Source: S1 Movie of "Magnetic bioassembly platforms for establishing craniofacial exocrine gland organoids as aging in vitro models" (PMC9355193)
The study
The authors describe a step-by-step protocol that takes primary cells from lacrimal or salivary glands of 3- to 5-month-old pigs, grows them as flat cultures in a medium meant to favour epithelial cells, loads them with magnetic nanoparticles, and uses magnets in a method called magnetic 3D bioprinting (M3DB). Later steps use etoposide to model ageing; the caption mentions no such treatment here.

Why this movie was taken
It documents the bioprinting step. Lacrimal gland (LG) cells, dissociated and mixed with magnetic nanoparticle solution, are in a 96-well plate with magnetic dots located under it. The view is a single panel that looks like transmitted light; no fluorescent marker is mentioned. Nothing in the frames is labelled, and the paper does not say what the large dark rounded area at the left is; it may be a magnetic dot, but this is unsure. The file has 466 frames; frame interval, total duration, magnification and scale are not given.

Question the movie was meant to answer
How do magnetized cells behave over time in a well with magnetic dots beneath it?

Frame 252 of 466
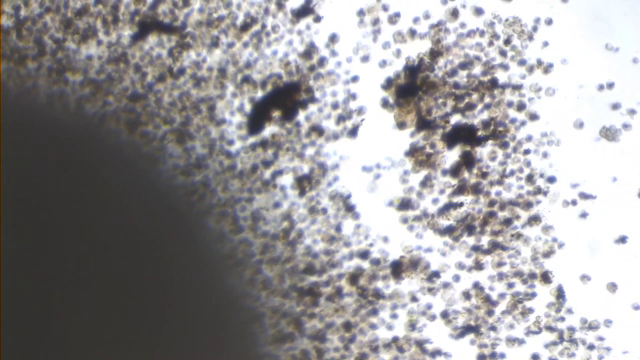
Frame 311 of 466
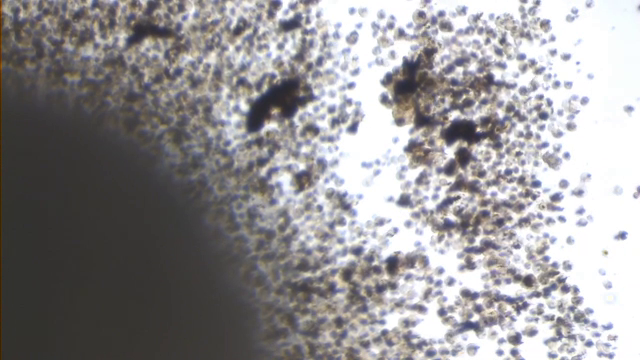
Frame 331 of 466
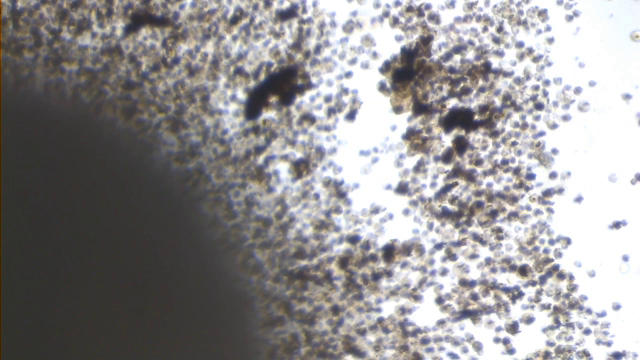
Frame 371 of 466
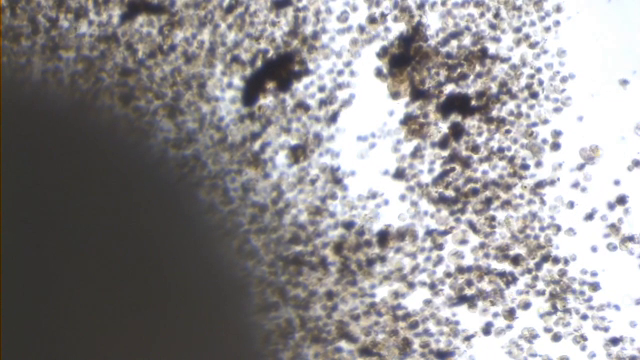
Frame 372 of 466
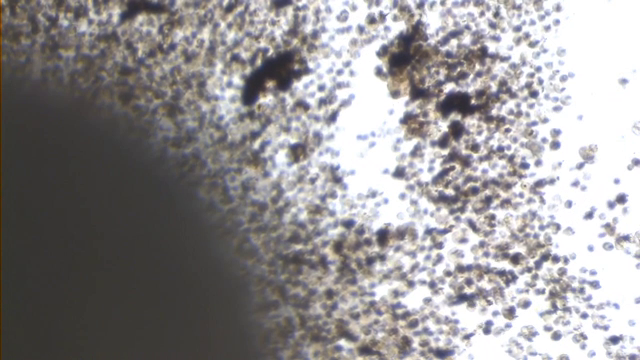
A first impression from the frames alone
Gathered cells sit as evenly spaced dots instead of touching. Seen: many dark cell centres at this border keep similar gaps for a long time, while outer cells form inward-pointing rows. Established: side-by-side induced dipoles repel and end-to-end dipoles attract. Inference: near a magnet under the well the field may be more vertical, so cells lying on the floor repel sideways; farther out a more horizontal field favours rows. Magnetic loading would then both gather cells and keep neighbours apart, which could help explain why packing shows no compaction until the magnet is removed. The gaps may instead be pale cell bodies washed out by exposure and defocus.

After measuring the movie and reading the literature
Apparent gaps between gathered cells are one cell-width
In one movie of magnet-gathered tear-gland cells, the dark dots in the crowd sit about one cell-width apart, much as in a farther crowd, so the movie gives no sign that cells near the magnet push each other apart.

What cannot be tested comes first: without a membrane label, scale, magnet-off record or second movie, neither true contact nor repulsion can be shown. The question left is whether the dots are farther apart, or more even, than ordinary packed cells.

The dots are real. Along the clearing, in frames 252-466, nearest dark centres lie 8.5-9.0 pixels apart (N=68-69 per frame). Single rounded cells measure 9-10 pixels before heavy overexposure, so most apparent gaps are probably the pale outer parts of neighbouring cells. Later, isolated cells measure only 7.3-7.9 pixels; I read that as rims lost to overexposure, which reaches 15-23% of pixels, but it counts against me.

A first gap count was biased by the shadow of the dark disc, and I withdraw it. With local background corrected, 39 of 273 late border pairs look open, against 80 of 415 in the outer crowd; before strong overexposure the counts are 24 of 200 and 43 of 228. Some gaps exist, but they are not commoner near the magnet. The test finds only 9 of 13 obviously wide late border pairs and would miss gaps of a pixel or two.

Evenness is weak. Spacing variation (0.21-0.22) equals that of random discs. Six-fold order is slightly above random in 2 of 4 frames, and spacing exceeds a six-pixel hard-core model by 2-4 standard deviations; the outer crowd exceeds it too. Randomly placed simulated cells, passed through the same detector, give similar variation, while planted well-ordered lattices are recovered clearly. Slight order cannot be excluded. Nor are the dots fixed: a tracked patch loses most of its resemblance to frame 252.

The rows hold up. In the outer crowd, elongated dark clumps point toward the disc in early frames and in 12 of 12 late tests; closer in, alignment is weaker and scattered. End-to-end magnetic chaining is a likely but untested cause; a tilting field or plain crowding could explain the difference.

The source paper's text and Fig 4 do not discuss spacing; Fig 4A shows individual round cells after three hours of printing. The nearest paper I opened describes printed cells as connected but loose, contracting after magnet removal through rearrangement. Out-of-plane repulsion is established for beads, not shown here for cells.

I conclude, at about 85%, that these are ordinary loosely packed or touching cells whose dark cores look like spaced dots. Nothing new is established.

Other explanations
1. Side-by-side dipole repulsion specific to the near-magnet crowd (about 5%). For: established bead physics (PMC9921439); stronger rows outside than inside, which a tilting field would give but crowding would also give. Against: no larger spacing and no more gaps than outside, no consistent extra order. Untested: field direction, magnet removal. 
2. Passive jamming with little adhesion in ultra-low-attachment wells, leaving some small real gaps (about 7%). For: 39 of 273 open pairs; Fig 4A shows individual round cells, some apart, after 3 h. Against: most pairs show none. Needs no repulsion. 
3. Overexposure alone (about 3%). For: 15-23% saturated pixels; measured widths shrink late. Against: open-pair share similar before it (24 of 200) and after (39 of 273). 
4. Detector exclusion distance: random overlapping cells return CV 0.18-0.23, so measured evenness alone is uninformative; a contributor to the main explanation.

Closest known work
Nearest: PMC4568483 (opened in passages): same magnetic printing, 3T3 cells; cells on the magnet are 'connected but loose' and the spheroid contracts after removal, attributed to rearrangement. Same: loose packing on the magnet. Differs: no pair spacing or repulsion in passages read. Left as new: nothing established; only an untested repulsion idea. 
PMC9921439 (opened in passages): superparamagnetic beads repel when the field tilts beyond 54.7 degrees out of plane. Same physics, beads not cells. 
PMC4448895 (opened in passages): side-by-side nanorods repel; field gradients can oppose this. Rods not cells. 
PMC13296686 (opened in passages): review; endothelial cells in ferrofluid form linear chains. Same: rows; differs: unlabelled cells. 
PMC9603906 (opened in passages): magnetic 3D culture review; nothing on repulsion in passages returned. 
Searches returned no paper on repulsive spacing of magnet-loaded cells during printing.

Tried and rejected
My uncorrected gap test was biased by the disc's shadow; the corrected one removed most of the inner/outer difference, and the argument that gaps run opposite to prediction was dropped. Fixed boxes ignored a 47-px drift; the border box was re-run with tracking. Doublet spacing (medians 10.0-11.6 px) is shaped by its 14-px selection cut and was not used. Phase-correlation persistence failed after frame 330 and was replaced by tracking. One script failed on a library argument.

